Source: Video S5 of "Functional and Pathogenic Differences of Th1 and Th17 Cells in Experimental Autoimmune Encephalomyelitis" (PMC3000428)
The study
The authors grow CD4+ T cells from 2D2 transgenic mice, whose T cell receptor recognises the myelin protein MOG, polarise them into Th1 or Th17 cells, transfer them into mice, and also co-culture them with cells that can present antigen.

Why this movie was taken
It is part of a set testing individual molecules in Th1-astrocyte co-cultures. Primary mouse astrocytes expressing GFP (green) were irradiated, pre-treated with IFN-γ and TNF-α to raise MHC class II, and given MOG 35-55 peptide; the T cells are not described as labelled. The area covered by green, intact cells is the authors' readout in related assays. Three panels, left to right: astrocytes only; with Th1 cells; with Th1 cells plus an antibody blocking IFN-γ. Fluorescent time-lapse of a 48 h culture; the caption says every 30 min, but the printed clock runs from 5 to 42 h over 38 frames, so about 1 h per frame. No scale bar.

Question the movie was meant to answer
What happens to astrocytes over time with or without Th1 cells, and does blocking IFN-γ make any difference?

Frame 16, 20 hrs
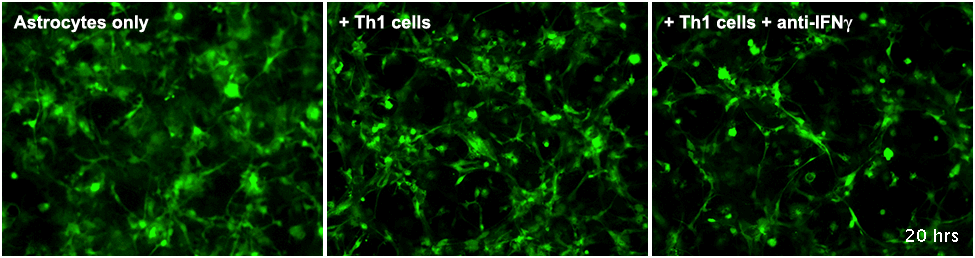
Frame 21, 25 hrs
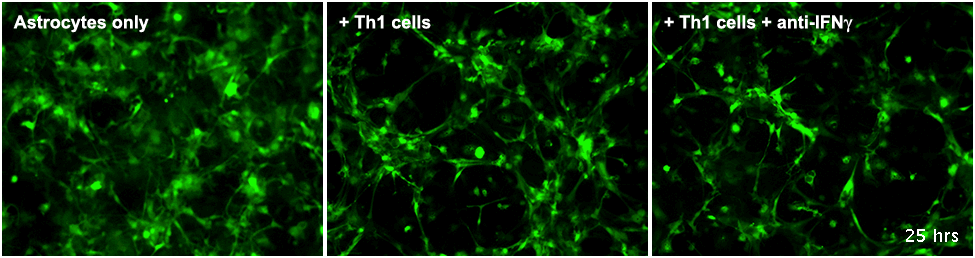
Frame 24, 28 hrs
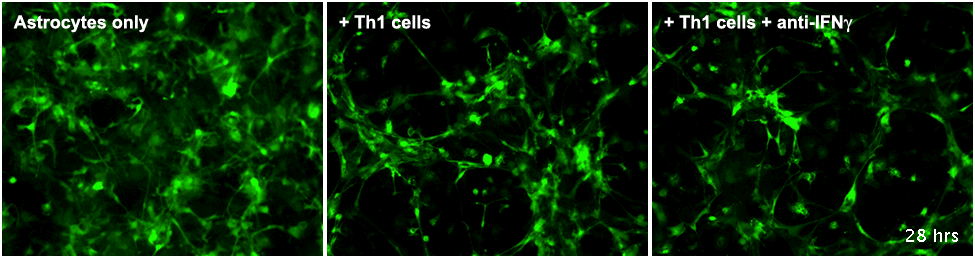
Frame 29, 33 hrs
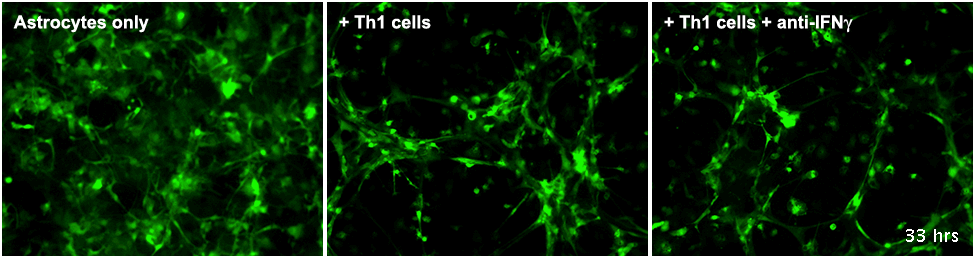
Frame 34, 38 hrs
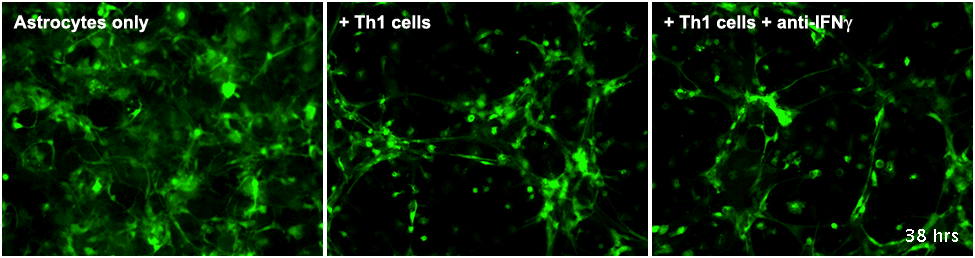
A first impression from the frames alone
Gaps grow from existing holes and round off like a dewetting contractile sheet, but only with Th1 cells. Seen: the dark upper gap with Th1 cells alone is present at 5 h and later enlarges into a rounded void. Under blockade wide voids bordered by arc-shaped, tangentially stretched astrocytes form and persist. Astrocytes alone also contain a dark gap from the start, yet it barely enlarges over 37 h. Inference: a hole is not enough. Th1 cells may raise contractility or weaken adhesions so that holes become unstable, and killing a few anchor cells could then be amplified mechanically into large losses of area. The GFP-area readout would overstate direct killing.

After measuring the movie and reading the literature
Th1 cells make astrocyte layers open round holes
In all 8 cultures filmed with Th1 cells, and in none of 7 without them, an astrocyte layer broke into large dark gaps that were often round when young; the sheet around the gaps often moved away from them, but most of the green signal was lost, so killing or detachment remains the larger likely cause.

The decisive tests (myosin inhibition with a death marker, forces, laser holes) cannot be run on these movies, so the cause is untested.

What is seen is clear. Large voids open in 8 of 8 astrocyte panels with direct Th1 contact and in 0 of 7 without, although S2 astrocytes alone and S2 Th17 rose a little (to 15.5% and 17.4%). In Video S5 void area reaches 65% with Th1 cells and 72% with anti-IFN-γ, against 9% alone.

'Growth from existing holes' is partly right. Voids favour places that began dim in 8 of 8 Th1 panels, and one S2 hole grew from 193 px. But voids contained initial holes more often than chance in only 4 of 8 panels, neither of them in S5, and 62 of 101 initial holes were inside voids at onset. The S5 upper 'gap' was filled by dim material until about frame 14. One S3 hole opened in covered sheet between frames. Thin places are weak spots; a prior hole is not required. Young voids can be round; merged ones are irregular.

Evidence that the sheet pulls back is real but mixed. Texture moves away from voids in 5 of 7 Th1 panels tested, marginally in S2 and not in ZVAD; 0 of 3 controls show it clearly. Texture 8-14 px from the edge is tangential in 5 of 6 Th1 panels, not with anti-IFN-γ, and in no control at the same frames, though two controls show it at frame 1. One hole shows light building up at its edge and one void leaves branched cells standing.

Light accounting speaks against pulling back as the main event. In 13 of 24 windows the field lost as much light as the new void or more; a quarter or more reappeared elsewhere in 7, and the rim brightened by over 5% in 3. The display is 8-bit, with up to about 3% of pixels at the top level, so these are estimates.

Fibroblasts are lost to Th1 cells without, by eye, a round-holed network; they differ in cell type and arrangement.

My reading is killing or detachment first, with some widening by a cohesive sheet. Size alone does not explain stability, since a control gap larger than the S2 hole's start stayed put.

The paper shows the end state (Fig 7B) and reads area as surviving cells (Fig 6C). Contractile hole opening is known in smooth-muscle sheets (PMC10008632). What is left as new is the astrocyte and Th1 setting, not a mechanism.

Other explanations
A. Local killing with survivors passively outlining gaps. For: 13 of 24 windows show no net relocation and rims rarely brighten; rounded bright bodies appear; ZVAD shows no outward motion. Against: outward motion in 5 of 7 panels, residual cells left in one void, ring build-up in one hole. About 0.35 as sole cause.
B. Th1 cells raise contractility or weaken adhesion first, and cells detach later. For: voids form despite anti-FasL, granzyme B inhibitor and ZVAD (3 of 3 panels), though inhibitor efficacy is not shown in the movies. Against: no force or death measurement; Th1 supernatant has no effect (1 panel). About 0.2 as main driver.
C. Any large enough hole is unstable. Against size alone: the S2 Th1 hole began at 193 px and grew, while the 762-px gap in astrocytes alone did not. For: it sped up only after passing about 1,000 px, and no control gap that large was tracked. About 0.15.
D. Artefact of focus, bleaching, threshold or drift. Against: panels without Th1 cells are comparatively stable and two thresholds agree in direction. S5 astrocytes alone is hazier, so absolute areas are not comparable. Under 0.05.
E. Unlabelled T cells pushing astrocytes aside. Not testable here; about 0.1 as contributor.

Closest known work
NEAREST OPENED: PMC10008632 (passages): contractile smooth-muscle sheets open holes, retract and round up, modelled as viscoelastic fracture then dewetting; blebbistatin suppresses detachment. Same: hole opening in a cohesive sheet. Differs: spontaneous, no immune cells, no killing, mechanism tested. Left as new here: the pattern in astrocytes, only with direct Th1 contact; the mechanism is not shown.
PMC3000428 (source, passages and Figs 6, 7 opened): same area loss, read as lysis.
Not opened, abstracts or openings seen only: PMC13469578 (model of hole formation in monolayers), PMC10165398 (adhesion loss drives cell rounding), PMC3210454 (sublytic toxin changes astrocyte shape), PMC8100528 (CD8 T cells with human astrocytes).
Seven searches found no report of T cells triggering such hole growth in astrocytes; this covers only openly licensed papers.

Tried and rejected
Final-void overlap with initial holes: uninformative once voids fill most of the field. Count of voids with an initial hole: above null in only 4 of 8 panels. Nearest-edge alignment (3-8 px): rejected, since gaps in astrocytes alone show it (0.27-0.42). Outer-ring alignment at f30 in S5 Th1: rejected, already present at f1. My first statement that outward motion is in most Th1 panels and 'never in controls' is narrowed to 5 of 7 and 0 of 3. First alignment run gave no output; first tracking run stopped after two panels and was redone. No lengths or speeds in micrometres: no scale bar. Not runnable: myosin inhibition, death marker, force, laser holes.

